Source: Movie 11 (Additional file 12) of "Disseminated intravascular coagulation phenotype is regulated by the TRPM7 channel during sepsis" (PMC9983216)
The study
The authors inject endotoxin (LPS, a bacterial product) into living zebrafish larvae to mimic sepsis, and test what TRPM7, a channel that lets calcium and other ions into cells, does in clotting and blood flow.

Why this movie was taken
It is one of four conditions: saline, endotoxin, endotoxin plus inhibitor, saline plus inhibitor. By its caption, this larva got endotoxin (100 ng in 20 nL, into the heart) and was bathed in FTY-720 (0.5 ng/µL), a non-selective TRPM7 inhibitor. In this line, Tg(fli1:eGFP)y1, vessel-lining (endothelial) cells and platelets (thrombocytes) are green. Single confocal view of a section of the caudal vein region. Larvae were injected at 4 days post fertilization and, per the methods, imaged about 24 h later, one image every 2 s for 60 s; the file has 27 frames, so its exact timing is unsure. No clock or scale bar is seen.

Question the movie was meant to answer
How do green platelets move through the vessel over about a minute in a larva given both endotoxin and FTY-720?

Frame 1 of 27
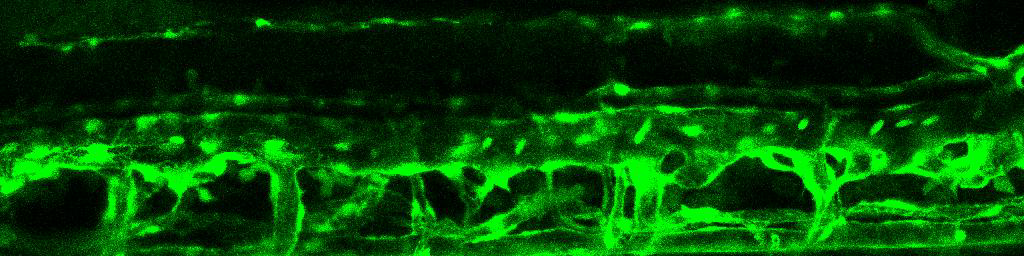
The caudal vein of this larva carries blood from the tail back toward the heart, through a lumen lined by thin endothelial cells. The fli1 reporter marks that lining as continuous walls and, beside the main channel, as a venous plexus: upright struts and tubes around dark spaces, probably the unlabelled tissue between vessels. Beyond the plexus runs a second straight vessel, probably the caudal artery. On the vein's other side lies a broad dark tube with a dotted labelled outline; it has no visible cells in its lumen and may not be a blood vessel at all. The reporter also marks thrombocytes, the nucleated fish counterparts of platelets, so the compact oval or rod-shaped bright cells between the vein's walls are the likely candidates. Some may instead be endothelial cell bodies in the wall, and only movement will separate them.

Normally a quiet endothelium lets thrombocytes pass freely. In other work, endotoxin makes endothelium inflamed and adhesive, favouring capture and clotting, and TRPM7 contributes to how cultured endothelial cells respond to endotoxin [PMC3978016]. FTY-720 could dampen that, but its phosphorylated form also acts on sphingosine-1-phosphate receptors [PMC10635799], so any effect would not belong to TRPM7 alone.

At this moment the vein looks open: the candidate thrombocytes are mostly separate, most slanting the same way, and no clump blocks the channel. A single frame cannot show whether they are flowing, rolling or attached.

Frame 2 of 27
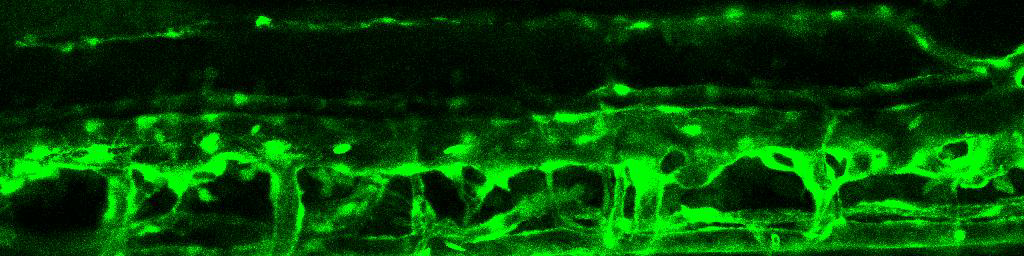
Blood is moving through the caudal vein and carrying unattached thrombocytes with it. The row of separate rod-shaped cells at one end of the channel has gone, leaving one similar cell near its former path, and the oblique cell farther along has also vanished. Other oval cells now occupy previously empty lumen, several of them about two-fifths of the visible channel beyond the old positions. That would fit carriage of the whole group away from the end where the row lay, which would make that end the tailward one, though a single pair of images cannot prove which cell is which. A compact bright cell has appeared in a narrow side vessel near the tailward end, and a slanted rod in the straight vessel beyond the plexus, so those vessels probably carry flow too.

The cells that turned over are therefore probably circulating thrombocytes. The thin spindle beside the departed row has stayed put, as an endothelial cell in the wall would. At least one oval body within the channel has also stayed, and could be a wall cell or an attached thrombocyte.

Some cells may simply have left the optical plane. Still, free passage argues against a complete blockage here, though without the other conditions it cannot be credited to FTY-720.

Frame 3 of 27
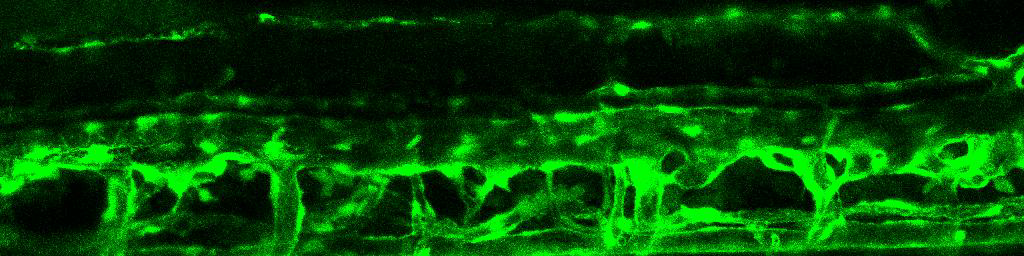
Thrombocytes are still passing through the open vein, and some now appear close against the wall. The separate oval cell in mid-channel and a smaller neighbour have left, while an oblique rod now lies farther along near the plexus-side wall. A compact cell low in the plexus and the rod beyond it have also gone, which again suggests flow reaches those vessels.

A large bright body beside that wall has lost its upper lobe, so a passing thrombocyte probably overlapped a resident cell in the previous frame. At a neighbouring wall cell, a short rod now projects into the lumen. Growing an extension that long within about 2 s is unlikely for an endothelial cell; this is more probably a thrombocyte touching the wall or crossing in front of it.

Two cells behave differently. In the straight vessel beyond the plexus, one compact cell at the foot of a strut has held exactly the same place in all three images, so it is either a wall cell or a thrombocyte being retained. In the narrow side vessel, the bright cell has blurred and moved only a short way, so flow there is probably slow.

The resident oval in the main channel also remains in place, but no growing aggregate surrounds it.

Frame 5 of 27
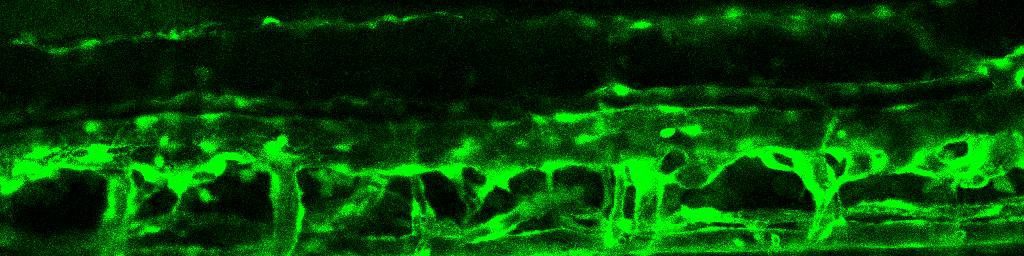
Thrombocytes keep travelling through the vein without staying at its wall, which weakens the idea that those seen there earlier had adhered. The rod beside one wall cell and the oblique rod near the plexus were both gone one image later. A shorter lobe then reappeared on that same wall cell, so it was probably passed or briefly touched by another thrombocyte.

The compact cell held at the strut foot beyond the plexus has now left too, leaving only a thin labelled ring. It was therefore probably a thrombocyte retained there for three images, roughly 4 to 6 s, and then released: a real but short stay, with no aggregate around it.

In between, a fresh set of ovals and rods appeared and left. In the vein most leaned one way, while two in the straight vessel beyond the plexus leaned the opposite way. Cells drawn out by their own motion during the line scan would do this if blood in the two vessels runs in opposite directions, as in a vein and an artery.

One oval now lies beside the resident oval body, which has not moved. Capture by an attached cell would look like this, but so would a chance pass; only persistence would show the start of an aggregate. No channel-blocking clump has formed.

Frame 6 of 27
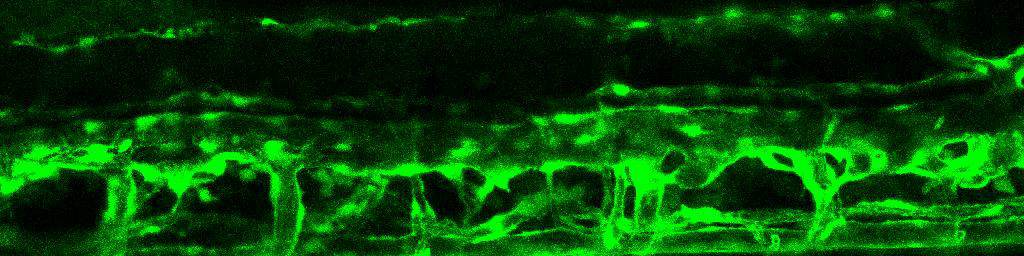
Thrombocytes are still being swept through the channel, and the pair that looked like a possible capture has come apart. The oval beside the resident body has left after a single image, while the resident body remains, so this was most likely a chance pass or a contact too weak to hold against flow, not the start of an aggregate.

Toward the other end of the channel, two compact cells near the plexus-side wall have also gone. The broader bodies around them stayed, as did a faint patch beside one of them, which fits endothelial cells in the wall, some slightly out of focus. An oblique oval now lies a short distance along, near the wall. It could be one of those two cells moving slowly along the vessel, or a new arrival.

Over this one interval, brief contacts without retention suggest little thrombocyte stickiness here, but the resident oval could still be an attached cell.

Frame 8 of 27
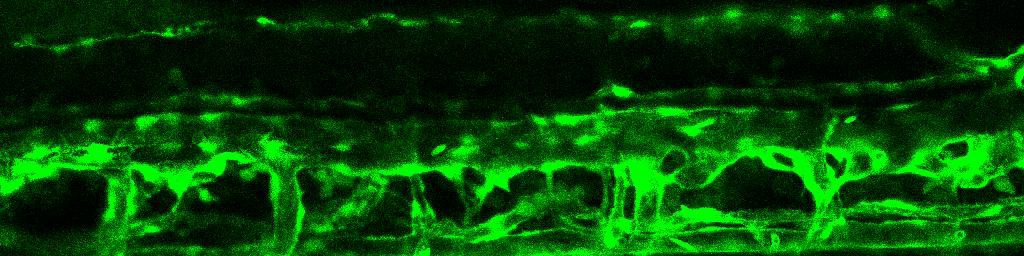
Thrombocytes are still washing through, but they arrive unevenly: the main channel briefly held almost no distinct passing cell before a new, scattered set arrived. The oblique oval near the plexus-side wall left within one image, so it was probably carried by flow rather than held there. The lull does not mean blood stopped, since stalled flow should have left cells in place. Thrombocytes are probably just sparse among red cells that carry no label.

One newcomer now lies near the plexus-side wall in mid-channel and another farther along, while a thin rod in a vessel beyond the plexus suggests continued perfusion there. A further rod juts obliquely from a stationary, tapered body in the channel. It was absent one image earlier, so a thrombocyte touching or crossing that body is likelier than a new cell extension. The body's tapered ends fit a flattened endothelial cell. Only persistence would show capture, and no aggregate is building.

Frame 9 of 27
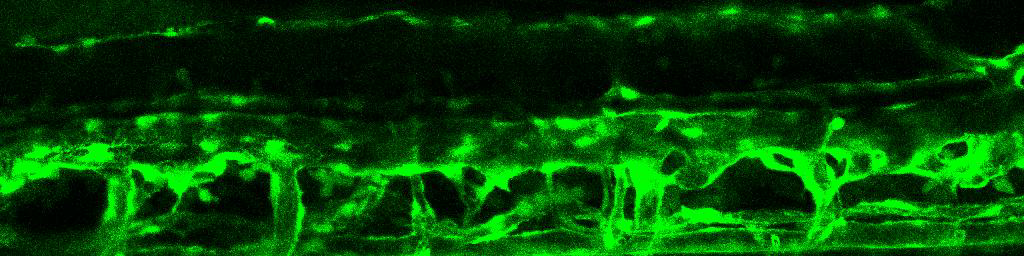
Thrombocytes keep passing through the vein, and the rod that seemed to stick to the tapered body has not been held. One image later that body is bare and still in place, so the rod was a separate cell and the contact, if real, was brief. Without the rod the body looks more oval, with only a short taper, so my case for a flattened endothelial cell is weaker; an attached thrombocyte remains possible.

A similar rod now angles into the lumen from a long, flat endothelial cell in the opposite wall. It may be a new arrival or the same thrombocyte carried a short way, and the sampling cannot separate these. The passing cell in mid-channel and the rod beyond the plexus have also gone.

A compact round cell now sits at the tip of a plexus strut, near where a small oval lay before. It could be a passing thrombocyte or one lodging there; only persistence would tell. No aggregate is forming.

The wall opposite the plexus is being pressed into the lumen along one stretch, together with the lining beyond it, while the far margin of the dark tube moves the other way. The tube itself is therefore swelling there and indenting the vein. A similar, smaller swelling lay farther headward in earlier images, so this is probably a wave travelling along the tube.

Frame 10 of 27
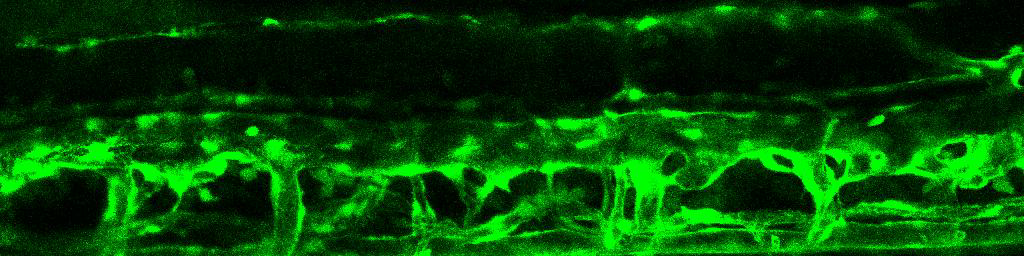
Thrombocytes are still being carried away rather than kept, and both contacts that needed persistence to count as capture have failed the test. The rod angled from the long, flat endothelial cell has gone, leaving that cell smooth along the wall, so the rod was a separate, briefly touching or passing thrombocyte. The round cell at the tip of the plexus strut has also left and the strut is bare, which argues against lodging there.

Two new cells now stand out in the vein: a compact round one far toward the headward end and an oblique oval just tailward of the strut. The round cell lies about two-fifths of the visible channel headward of where the rod was, the distance cells seem to cover per image, so it may be that same thrombocyte. The oval lies upstream of the strut tip, so it is more likely a fresh arrival than the strut-tip cell.

The resident oval body shifts slightly with the tissue and still gathers no neighbours. The wall opposite the plexus remains pressed inward, and the swelling of the dark tube now reaches farther tailward, yet thrombocytes still pass the indented stretch.

Thrombocytes thus seem to touch the vein wall without forming bonds that withstand flow. That would fit weak adhesion, whether from FTY-720 or simply because endotoxin did not make this stretch sticky.

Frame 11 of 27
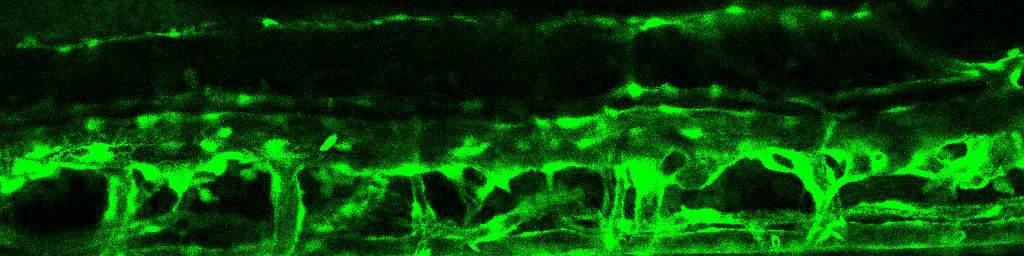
Thrombocytes are still being exchanged with the flowing blood. Neither of the two cells newly seen one image ago has kept its place. The oblique oval near the tailward end has gone, and a slanted rod now overlaps the blurred wall body about two-fifths of the visible channel farther headward, so it is probably the same cell carried along. The compact round cell has gone too. A small oval now lies a little farther headward, closer to the neighbouring wall bodies, and could be that cell slowed; a sharp oblique rod near the plexus-side wall lies upstream of it and is probably a new arrival.

The wall opposite the plexus has sprung back away from the plexus, nearly to its resting line, as the swelling of the dark tube moves on tailward. A pressure pulse inside the vein would have pushed the wall outward beyond rest, whereas this wall had first been pressed in from outside. The tube behaves like gut in peristalsis, so it is probably the hindgut, seen with labelled cells on its surface.

The resident oval moved only slightly during the indentation and less than the wall nearby, so it is probably not anchored in that wall. It could still be a cell in the near or far wall, or a thrombocyte attached to it. It has recruited no aggregate.

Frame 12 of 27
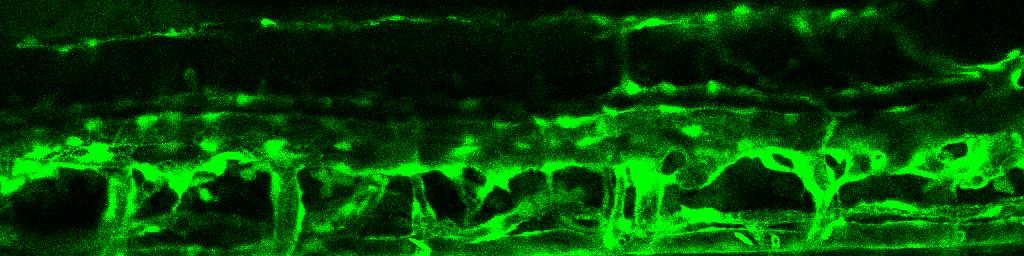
Thrombocytes are again being cleared from the vein rather than held. The sharp oblique rod near the plexus-side wall and the small oval closer to the neighbouring wall bodies have both gone after one image. The rod that overlapped the blurred wall body has left too, and a cell now lies near the headward end, where it would be if carried at the usual step. The broad cell at the top of the adjacent plexus strut, the strut's two walls and the softer bodies around them have stayed, as expected of endothelium, and the lumen between them now holds no distinct passing cell. This resembles the earlier lull and probably reflects sparse thrombocytes among unlabelled red cells rather than stalled flow.

Beyond the plexus, short bright rods have appeared in the straight vessel, near the foot of a strut and farther along. They lean the opposite way to the rods of the vein, which supports reading that vessel as the artery, with flow in the opposite direction.

The wall opposite the plexus is back close to rest, and the lining beyond it has swung slightly past rest away from the vein. The swelling of the probable hindgut has moved on tailward, so the indentation of the vein was passing and did not stop its flow.

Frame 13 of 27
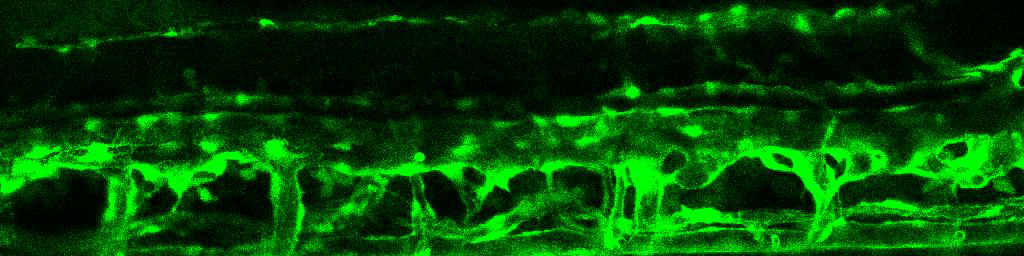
Thrombocytes are still turning over in the vessel beyond the plexus as well as in the vein. Beyond the plexus, the angular bright rod at the strut foot has shrunk to a faint remnant and one farther along has gone, so most of that set was passing through. One small body near there remains, so brief retention or a wall cell is possible. A compact round cell now sits at the top of a plexus strut on the vein side, as one did earlier before leaving; it is probably another passing thrombocyte.

On the probable hindgut, a thin strand crossing between its margins has faded while a faint oblique one has appeared farther tailward. Endothelium could hardly remodel that much in seconds. Strands on a moving, narrowing gut surface would swing into and out of the optical plane, and the swelling has by now passed on toward the tailward end, so peristalsis explains these changes without any remodelling.

The resident oval and the flat cell in the wall beside it persist essentially unchanged, with no thrombocytes gathering around either.

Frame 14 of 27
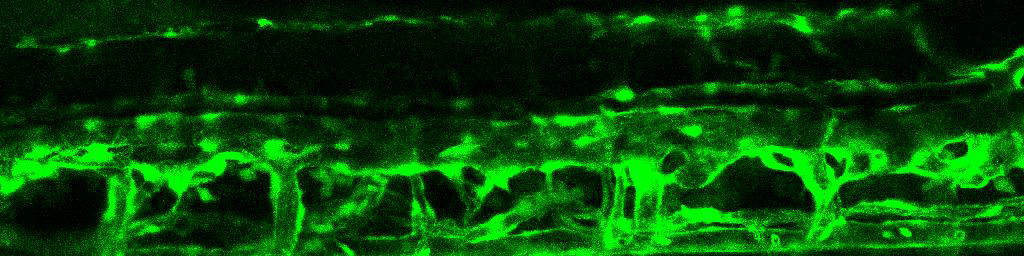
Thrombocytes are still not being retained at the plexus entrance: the round cell at the top of the strut has gone after one image and left the strut bare, so, like its predecessor, it was most likely passing through. The vein is not empty, though. A slanted rod now overlaps the blurred wall body just upstream of that strut, and a fainter streak with the same slant lies farther headward, so a few thrombocytes are still arriving. Beyond the plexus, several small ovals and rods have appeared in the straight vessel, two of them close together.

In the lining of the probable hindgut, a compact round body has become slightly oval and shifted a short way back along the wall, while the resident oval has held its position. It is probably a wall cell returning toward rest after the swelling passed, because the lining around it and the strands farther out are moving too. A thrombocyte creeping along that lining is less likely.

The resident oval still attracts no partners, and no aggregate has formed.

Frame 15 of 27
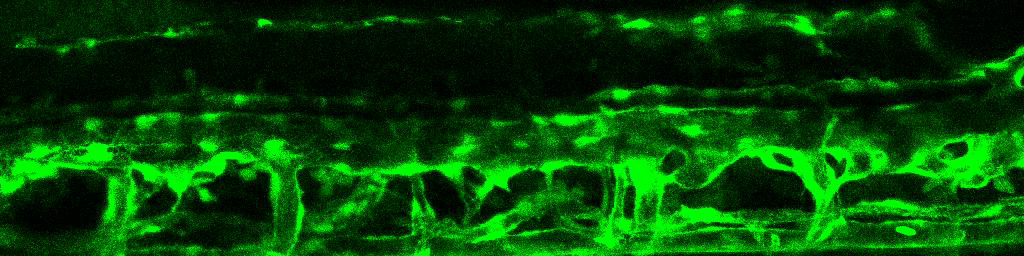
Thrombocytes still seem to be moving through the vessel beyond the plexus while the vein now holds no distinct new one. In that straight vessel an oval lies where one of a pair lay one image earlier, but it is larger and brighter and its fainter partner has gone, as have the small bodies elsewhere in the vessel. It could be the same cell held for one image or a newcomer arriving in the same place.

The resident oval keeps its place but now shows a fine taper at both ends instead of one. A spindle outline like this slightly favours an endothelial cell lying flat in the near or far wall over an attached thrombocyte. The change is small, and a slightly different optical level could produce it. It still has no partners.

The dark space between the vein's wall and the neighbouring hindgut lining has narrowed in one stretch and widened in another, and the strand crossing beyond it has faded. This uneven change fits a wave that has passed one stretch and is still settling in the next, rather than a pressure pulse, which should move the lining more evenly. No aggregate has formed.

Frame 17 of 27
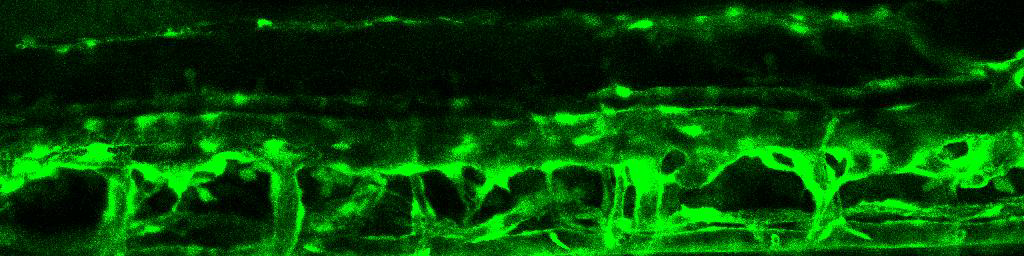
Thrombocytes are still moving through the straight vessel beyond the plexus, while the vein has again held no distinct new one. The oval there left within one image, and for that one image neither vessel held a distinct passing cell. Then a curved rod appeared in the straight vessel, with a straighter one beside a strut foot.

Both rods are long and slant the same way, opposite to the rods seen in the vein, and one is bent. A thrombocyte moving while the confocal scans it line by line would be drawn out like this, and opposite slants would then mean opposite flow. That is what a caudal artery alongside a caudal vein should show, so this vessel is probably the artery and the rods are cells heading tailward. Their shape comes at least partly from speed rather than tumbling.

The vein's gap has lasted several images, but no stranded cells or aggregate mark a stoppage; sparse thrombocytes remain likelier, though slower delivery is possible. The resident oval is unchanged and alone. In the hindgut lining, two wall bodies changed outline and one dimmed as the tissue settled after its wave.

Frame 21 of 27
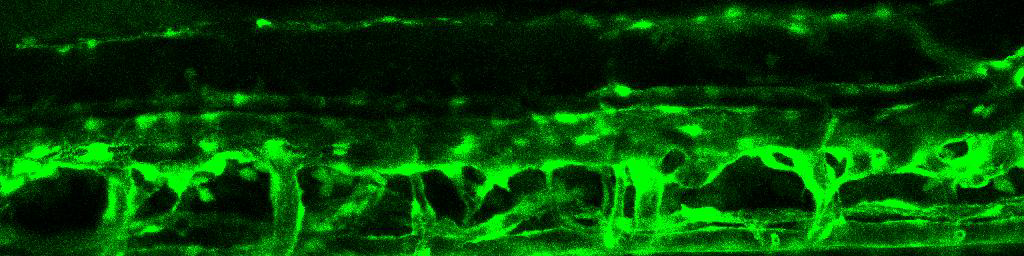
Thrombocytes are again passing through the vein, so its lull was a gap in labelled cells rather than a lasting stoppage. Two separate cells appeared first, one near the tailward end and one in mid-channel, and both left their places within one image. Now a ragged, two-lobed body lies in the lumen about two-fifths of the visible channel headward of the second. It is probably that cell carried onward, distorted during scanning, overlapping a small fixed wall cell; two touching thrombocytes are also possible. Only persistence would make it an aggregate.

Beyond the plexus, both slanted rods left first. Two compact ovals then appeared in the same probable artery and were gone one image later. Their rounder outlines suggest slower motion during the scan, perhaps between heartbeats, although cell orientation could also explain them. Flow there may therefore be pulsatile, but still carries cells away.

A pair of streaks now lies at the tailward end, close to the fixed spindle cell in the opposite wall, probably more thrombocytes entering. The resident oval remains alone, so sustained capture is still not evident.

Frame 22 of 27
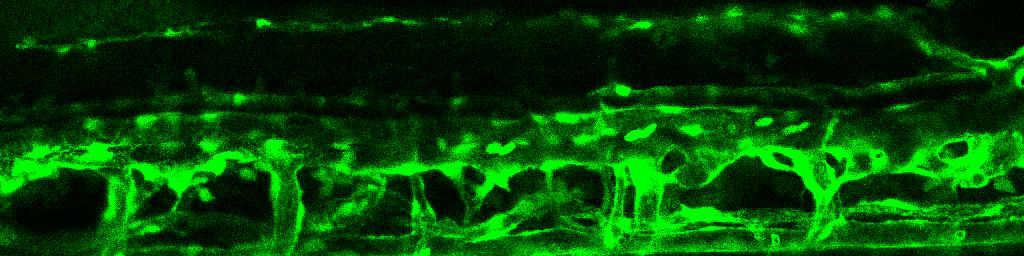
A fresh group of thrombocytes has entered the main channel, so delivery has resumed after the long gap and this stretch is still open to flow. At least four sharp, bright cells now occupy lumen that was clear of them one image ago: a bent one in mid-channel and three separate ovals or rods spaced farther along. Two of these slant the same way, as cells carried in one direction during the scan might, though their natural orientation could do the same.

The bent cell may be two thrombocytes touching end to end or one distorted by motion, so it is not yet an aggregate. Beside it, a blurred, two-lobed body keeps its place while its outline changes, and a small oval has appeared next to it. Its softness and fixed position favour an out-of-focus wall cell, perhaps overlapped by passing thrombocytes, but a loosely attached cell remains possible.

The plexus struts are essentially unchanged. Thrombocytes probably come in uneven bursts, and whether this group clears will test retention.

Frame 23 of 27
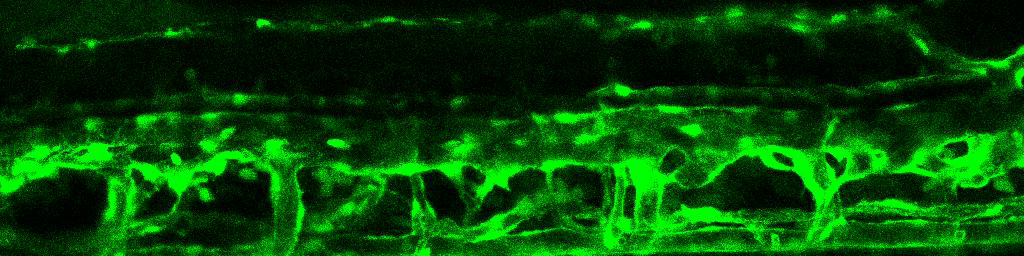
The group of thrombocytes has been carried headward within one image rather than held. The bent cell and all three separate ovals or rods have left their places, leaving no recognisable aggregate. New cells now lie toward the headward end: a sharp oval, a slanted one beside a wall body, and a smaller one close to a plexus strut. The first two sit about two-fifths of the visible channel headward of cells in the previous image, so they are probably members of the same group. If the bent cell was a pair in contact, the pair did not stay here. A small, faint body at one end of it has kept its place, so that part was probably a resident wall cell in partial focus.

The blurred two-lobed body also remains, but the small oval beside it has gone and a soft lobe now overlaps its flank. That fits an out-of-focus wall cell with passing neighbours, though a loosely held thrombocyte is still possible.

The resident oval is unchanged and alone. Flow seems open and capture weak, but this larva alone cannot show that FTY-720 is the reason.

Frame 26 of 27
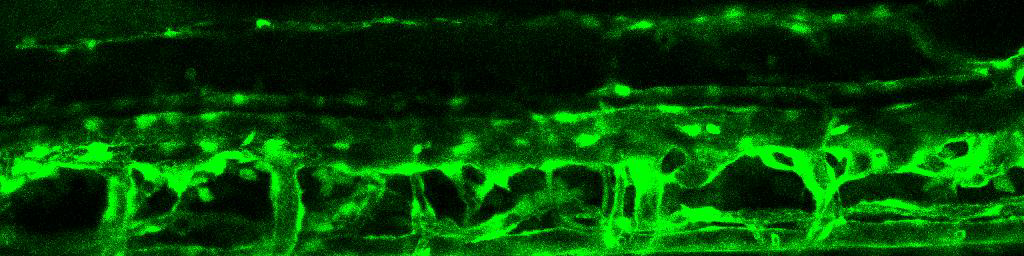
Thrombocytes are still arriving in bursts and being carried off by flow. The cells at the headward end all left within one image, and for that image the vein held no distinct passing cell. At least four separate cells then entered farther tailward. One image later they too had moved on, and several of the cells now seen lie about two-fifths of the visible channel headward of them, so part of this set is probably the same group carried along. Most of the elongated cells slant the same way, which supports my guess that motion during the scan draws out cells travelling in a shared direction.

The soft lobe on the blurred body also left, so it was probably a passing neighbour.

Three of the newest cells lie where capture could occur: a compact one at a strut top, an oval against a fixed oblique endothelial process, and another beside the resident oval. Similar contacts in the vein came apart within one image, so these are probably transient too, but they have not yet been tested. The vein remains open without an aggregate, though this larva alone cannot show that FTY-720 is responsible.

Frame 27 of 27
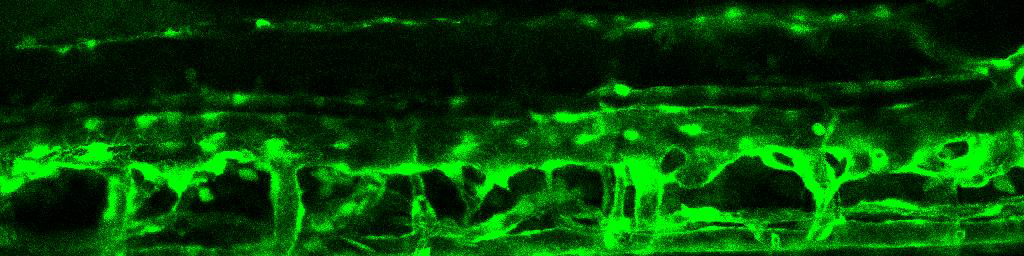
Thrombocytes are still being carried away rather than captured, and at least two of the three contacts left untested have failed. The compact cell has gone from the strut top, and the resident oval has lost its neighbour and is alone again. The oval on the tailward side of the oblique endothelial process has left too, while a rounder cell now lies close by on its headward side. It could be the same thrombocyte held back and slipping past, since that is the downstream side, or a new arrival; the process itself has stayed. A small cell also touched this process earlier and then left, so it may briefly slow passing cells. Another round cell has appeared in mid-channel. Their rounder outlines might mean slower motion during the scan, or just a different orientation. In the probable artery a long slanted rod shows flow continuing.

Across the movie, thrombocytes arrive in uneven bursts, touch or pass the endothelium and clear, without building an aggregate. One probable short stay, of three images, was seen in the vessel beyond the plexus. The resident oval's identity remains unsettled. This fits weak thrombocyte adhesion under endotoxin plus FTY-720, but only comparison across many larvae could suggest that the inhibitor matters, and its non-selectivity would still leave TRPM7's role unproven.

